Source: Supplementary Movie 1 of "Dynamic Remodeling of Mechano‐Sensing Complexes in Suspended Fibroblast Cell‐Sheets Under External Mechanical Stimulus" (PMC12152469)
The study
The authors grow NIH 3T3 mouse fibroblasts to confluence on a temperature-sensitive dish, release them as a freestanding single-layered cell-sheet by cooling, hold the sheet above a glass-bottom dish between two glass microneedles, pull one needle away from the other, and examine cytoskeletal and adhesion proteins in the sheet.

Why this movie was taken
It is the live record of the actin cytoskeleton during the stretch itself. Cells express RFP-actin (shown in grey; brighter means more actin signal). Imaging is by spinning disc confocal microscope with a 60x oil objective, and the images were deconvolved. There is a single panel. The needles are to the left and right, outside the field, so the stretch axis is horizontal. In most of the paper's experiments sheets were stretched to 200% of their starting length, within 1 min; the exact value for this movie is not given. The clock printed at top left runs from 0 to 33 s over 34 frames, about 1 s apart. No scale bar is shown.

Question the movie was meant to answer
What happens to the cells and to their actin while a suspended fibroblast sheet is stretched?

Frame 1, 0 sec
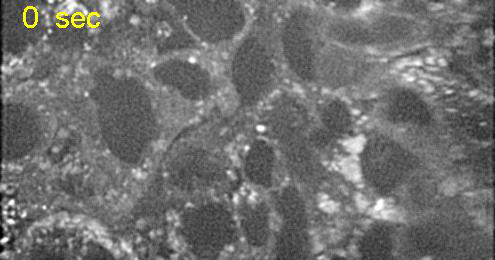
These NIH 3T3 fibroblasts form a living membrane one cell thick, held together by cell-cell junctions and probably by the matrix they secreted before release. On a dish, fibroblasts spread by pulling on focal adhesions through actomyosin stress fibres. Cooling the temperature-sensitive surface takes that anchorage away; in mesenchymal stem cell sheets released this way, cells contract and round up, and their aligned actin becomes multidirectional (PMC8046983). Here the needles become the only external anchors, so pulling one sends load from cell to cell through junctions, cortex and cytoplasm. The experiment asks whether actin is passively deformed, breaks, or reorganises into load-bearing bundles within seconds.

At the start the sheet looks slack. RFP-actin is mostly a diffuse cytoplasmic haze, which fits unpolymerised actin plus fine mesh, with puncta along some cell margins and around nuclei. The dark ovals are nuclei, which largely exclude actin; they are closely packed, and many are round or elongated across the future stretch axis. Long stress fibres are nearly absent. Dense actin clumps sit against one nucleus and below it, perhaps remnants of collapsed fibres or crumpled cortex. In this plane only the upper right holds short streaks lying roughly along the axis, possibly folded cortex or local pre-tension.

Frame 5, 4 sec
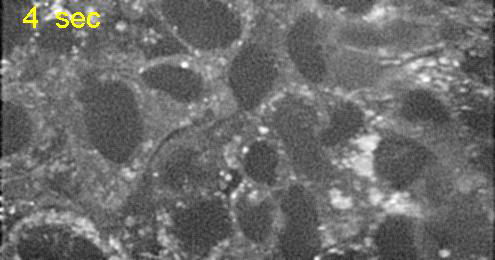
The pull has now reached these cells, and the sheet is deforming as a connected whole. For about two seconds it hardly moves. Drift begins near 3 s, and most of the displacement comes between 3 and 4 s. Nuclei on the two sides move toward opposite needles while those in the middle stay nearly in place, lengthening this patch by roughly a tenth. Cells near the upper and lower edges shift slightly inward, as expected when a soft sheet narrows under uniaxial load.

Neighbours keep their arrangement, so junctions are holding. The oblique boundary left of centre lengthens and tilts toward the axis, and several upright nuclei widen along it, including the small central one, which becomes rounder. Nuclei therefore seem to receive strain, probably through the surrounding cytoskeleton, though a focus shift could add to this.

Actin is mostly carried passively: the dense clumps travel with their nucleus, largely intact, and no new long fibres have appeared.

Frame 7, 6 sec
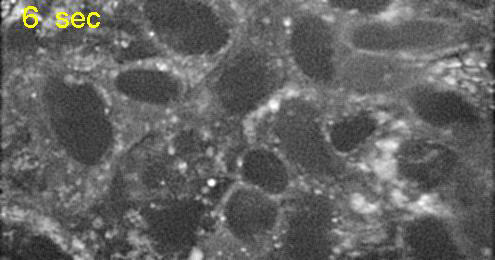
The sheet is now in sustained and quickening extension: cells on opposite sides separate by about 8% and then nearly 11%, lengthening this patch by roughly a fifth. Nuclei hold their neighbour order and no tear opens, so load still passes through intact cell-cell contacts. Nuclear response is uneven. The small central nucleus, its lower neighbour and the one near the right side widen along the axis, while the large left nucleus stays upright, only tilting. This probably reflects differences in nuclear stiffness or cytoskeletal coupling.

The dense actin clumps look looser and more ragged, and actin along the central cell's upper margin looks more continuous. Before the pull, the same cells already showed broken clumps and this actin-rich margin one to two micrometres away in depth, so a shifting optical plane probably explains much of both; clump unfolding is possible but not established. A streak sharpens across the right nucleus, perhaps overlying cortex or an envelope fold, with the same caution. Long aligned stress fibres are still absent.

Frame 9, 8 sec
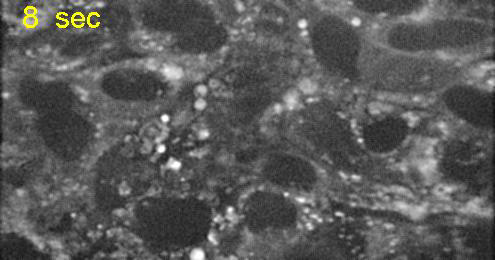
The sheet keeps extending, by about 8% and then 11%, and the optical plane now passes through a different depth of the cells, which complicates the first apparent alignment of actin. Between 7 and 8 s, the clumps below the right-hand nuclei lose their blocky shape and give way to several roughly parallel streaks along the stretch axis, while the larger clump beside the nucleus spreads and dims. Short axial streaks already lay a few micrometres away in depth in these cells before the pull, so part of this change is exposure of another plane. The live streaks are more strongly aligned than those, which favours existing filaments or folded cortex being pulled straighter over new assembly within one second. They are short and patchy, not yet clearly stress fibres.

The central small nucleus and its lower neighbour widen along the axis. The large left nucleus leans and looks indented, but an indented outline was also present at this depth before stretching, so it need not report local load.

Left of centre, bright spheres and ring-like bodies become prominent, possibly blebs or actin-coated vesicles. A similar column of bright bodies was already present at this depth before the pull, so the stretch probably reveals rather than creates them. No clear tear opens.

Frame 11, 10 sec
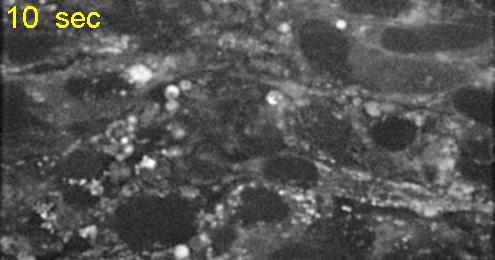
The sheet is still extending, but more slowly and less evenly. Actin landmarks left of centre and the small round nucleus on the right separate by about 13% by 9 s, then by only about 6% more. In the second step that nucleus nearly stops while the left side keeps moving, and the cell at upper right drifts left with little internal lengthening. Strain is therefore probably shared unevenly among cells.

Actin aligns further. The streaks below the right-hand nuclei now run in longer tracks from the central nucleus, and a thin line sharpens along the lower margin of the upper-right cell. Straightened cortex or cell-edge filaments drawn taut remain more likely than new assembly, though refocusing could contribute.

By contrast, the spheres left of centre stay round and travel together, so they appear to be carried rather than stretched, like vesicles or blebs. The upper-left nucleus becomes mottled and indistinct, more likely leaving the focal plane than rupturing.

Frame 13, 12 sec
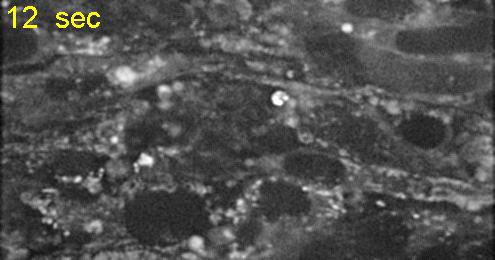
The sheet regains pace and shears strongly as it lengthens, with a long actin arc emerging along its central cell border. The upper-left actin clump and the small round right nucleus separate by about 10%, then by about 7%. Lower cells, including the large nucleus, move toward the right needle while the spheres above them move left. Adjacent rows therefore carry unequal displacement, probably through uneven coupling and oblique junctions, yet no tear opens.

The actin arc along the upper margin of the central cell now reads as a nearly continuous taut line, joining the upper-left clump region to the upper-right cell. The lower-right streaks travel outward as distinct parallel tracks without clear brightening. Both favour straightening and alignment of existing cortical or junctional actin; bundling or a focal shift could contribute, and RFP-actin alone cannot exclude assembly.

The central nucleus elongates along the axis, while the small right nucleus mostly translates, so nuclear strain remains uneven.

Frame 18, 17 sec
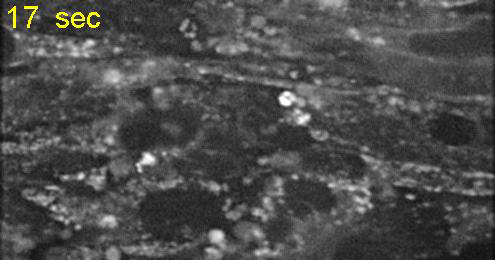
The sheet is still being stretched, but more slowly and in two bouts with a near-standstill between them. The upper-left actin clump and the small round right nucleus separate by about 5% by 13 s, move apart by only about 1% per second from 13 to 15 s, then separate by about 3% per second to 17 s, about 14% in all. The pause probably reflects uneven needle motion, though slack being taken up elsewhere is possible.

The actin arc over the central cell flattens toward the stretch axis, and the lower-right tracks become straighter and more parallel. Both remain beaded and do not clearly thicken, favouring tightening of existing cortical or junctional actin over new stress fibres.

The large lower-left nucleus and its neighbour below the central cell mostly translate with little widening, so much of this extension probably falls on cytoplasm and cell borders. A nuclear-like oval sharpens left of centre while the upper-left clump and upper-right nucleus blur, indicating a focal shift rather than actin loss. No tear opens.

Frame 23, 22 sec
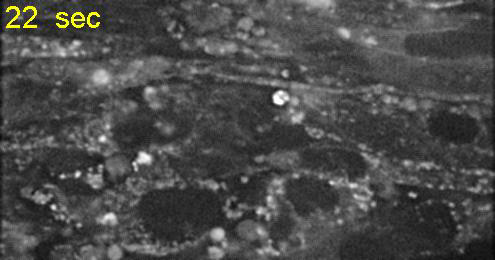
The sheet reaches the end of its extension and then nearly holds. The upper-left actin clump and the small round right nucleus separate by about 3% by 18 s and another 1% or so by 19 s. After that lengthening stops and the patch shortens by about 1% by 22 s, while from 20 to 22 s it also drifts slightly back toward the right needle. The needle has probably stopped or paused; the shared drift looks like movement of the whole sheet, whereas the small shortening could be slight elastic recoil, or strain passing to parts of the sheet outside the field. The last extension still carries some shear, since the upper-left cells shift further left than the row below.

During the hold, the actin arc over the central cell stays straight and aligned, without clear thickening, so its alignment persists without further lengthening. The lower-right tracks become more beaded and less continuous. Nearby puncta also sharpen and the left nuclear oval fades, so a focal shift explains this better than filament rupture, though local loosening is possible. The large lower-left nucleus keeps its shape, and no tear opens.

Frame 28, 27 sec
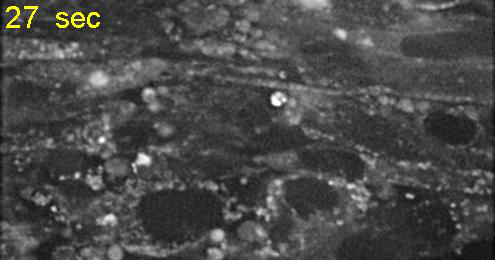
The sheet nearly holds its new length, with no tear or further extension and a shortening of only about half a percent over these five seconds. The upper-left actin clump and small round right nucleus keep essentially the same spacing, so any recoil or creep along the axis is very small. Upper cells drift very slightly left while the lower row stays almost still, perhaps from residual shear settling or slight sheet movement. Tension could still be relaxing inside, since constant length does not reveal force.

The actin arc over the central cell persists as a fine, continuous line running into the right-hand cell border, without convincing thickening. Over these five seconds, the actin therefore keeps its alignment without visibly building thick stress fibres. The beaded oblique margin and lower-right tracks fade further, while the right nucleus gains a clearer outline and a dim nuclear-like oval appears at the far left. Slow axial drift probably explains these opposite changes better than actin loss or assembly. The large lower-left nucleus keeps its shape.

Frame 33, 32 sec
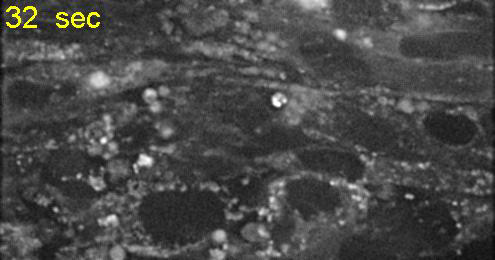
The sheet still almost holds its stretched length about thirteen seconds after extension stopped. The upper-left actin clump and the small round right nucleus keep their spacing to within frame-to-frame jitter, the patch as a whole shortens by only about half a percent, neighbours stay in order, and no tear opens. The junctions and cytoskeleton therefore bear the imposed shape without obvious slippage, although internal tension may be relaxing.

The actin arc over the central cell gradually loses contrast, most noticeably from 29 to 31 s, and by 32 s its middle is a softer band, still along the axis. Nuclear-like ovals become clearer at far left and above the arc, and another sphere sharpens beside the left-hand pair. Continued axial drift explains these changes together better than depolymerisation, though local slackening of the arc is possible.

The spheres remain round, consistent with little direct loading. Within this half-minute, actin has mainly been straightened and aligned along cell borders; thick stress fibres have not visibly formed in this plane, and slower remodelling remains untested here.

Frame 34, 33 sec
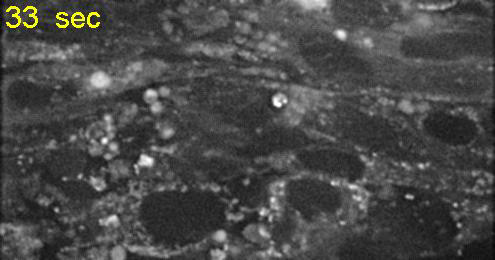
The sheet does not visibly change in this last second: it remains at its stretched length, with neighbouring cells in the same order and no recoil or tear. The actin clumps, spheres and ring-like bodies on the left keep their shapes and spacing, and their tiny shared shift toward the right needle is no larger than earlier jitter. The nuclei keep their forms too, with slightly crisper edges that fit a small focus change.

RFP-actin still forms fine, partly beaded lines along the stretch axis at the central cell borders, with no new thick bundles in this plane. The movie therefore ends with the sheet holding its shape through intact cell-cell connections and with actin more aligned than at the start. Actin turnover and stress relaxation probably continue underneath, but neither force nor filament assembly can be read from these frames.

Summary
This fibroblast sheet behaves as a connected, deformable solid: load from the needles passes between cells through their contacts, and probably through secreted matrix. At 0 s the sheet is slack, with diffuse RFP-actin, puncta and dense clumps, and almost no long fibres. The pull reaches these cells at about 3 s, is fastest from 4 to 9 s (roughly 7–11% per second), nearly stands still from 13 to 15 s, and ends by about 19 s. The patch is then about 2.2 times as long and about 15% narrower, and from 8 s onward its rows have also sheared strongly.

Small nuclei change from upright or round to elongated along the axis. Aligned actin streaks appear from about 8 s, partly because the optical plane moves by a few micrometres, and by 12 s an arc runs along the central cell border. Alignment across the field peaks at 17–18 s. The speed favours straightening of existing cortical or junctional actin over assembly. From 19 to 33 s the sheet shortens by only about 2% and does not tear, while its actin lines stay fine and soften as focus drifts.

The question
The cells lengthen along the stretch axis, keep their neighbours and stay joined, while many nuclei elongate or tilt. Their actin changes within seconds from haze and clumps to thin, beaded lines along the axis, mainly at cell margins. Compare 0 s with 12 and 17 s; 27 and 33 s show weaker but still axial alignment. Stacks of the same patch taken before stretching (Movie S2) show no plane as aligned across the field as the live sheet at 12–18 s, so focus alone does not explain the alignment. After a 30 min hold (Movie S3), axial lines are present at these borders.

The movie answers the question partly. Deformation and alignment are clear. The change from clumps to streaks at 5–8 s is not, because similar looser clumps and short streaks already lay at another depth. Whether actin polymerises or bundles is also open, since RFP-actin reports both monomer and filament. Thick stress fibres do not visibly form in this plane; adhesions and force are not shown.

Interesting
1. Nuclear elongation seems front-loaded. By 8 s the small central nucleus lengthens by about two-thirds and its lower neighbour doubles. From then to 33 s the first gains only about a quarter and the second almost nothing, although the tissue extends by about 40% more. Nuclei may stiffen with strain, as lamin A/C makes isolated fibroblast nuclei do at long extension (PMC13640706), or decouple from the cytoskeleton. Confidence is moderate, because optical plane matters. Test with z-stacks of labelled nuclei, lamin A/C knockdown and LINC disruption.

2. Strain is uneven between cells. From 8 to 33 s the upper clump and right nucleus separate by about two-thirds, but two lower nuclei by only about a third, and rows shear from 8 to 19 s. Cells may differ in stiffness, contacts may slide, or the needles may pull off-axis. Confidence in the unevenness is high, in its cause low. Test with strain mapping alongside cadherin and matrix labels.

3. RFP-actin signal falls by about a third during extension and levels off when it stops. Bleaching alone would not follow the pull. The patch covers almost twice its starting area, so the cells have probably thinned and spread their actin; the focal shift contributes. Confidence in the timing is high, in the cause moderate. Test with thickness measurements and a volume dye.

4. The round actin-positive bodies that become prominent by 8 s were probably there before the pull: similar bodies lie a few micrometres away in depth in the pre-stretch stack, and others like them are seen after 30 min. They stay round, so they probably carry little load. They could be blebs, vesicles or debris from dying cells. Test with membrane, endosome and death markers.

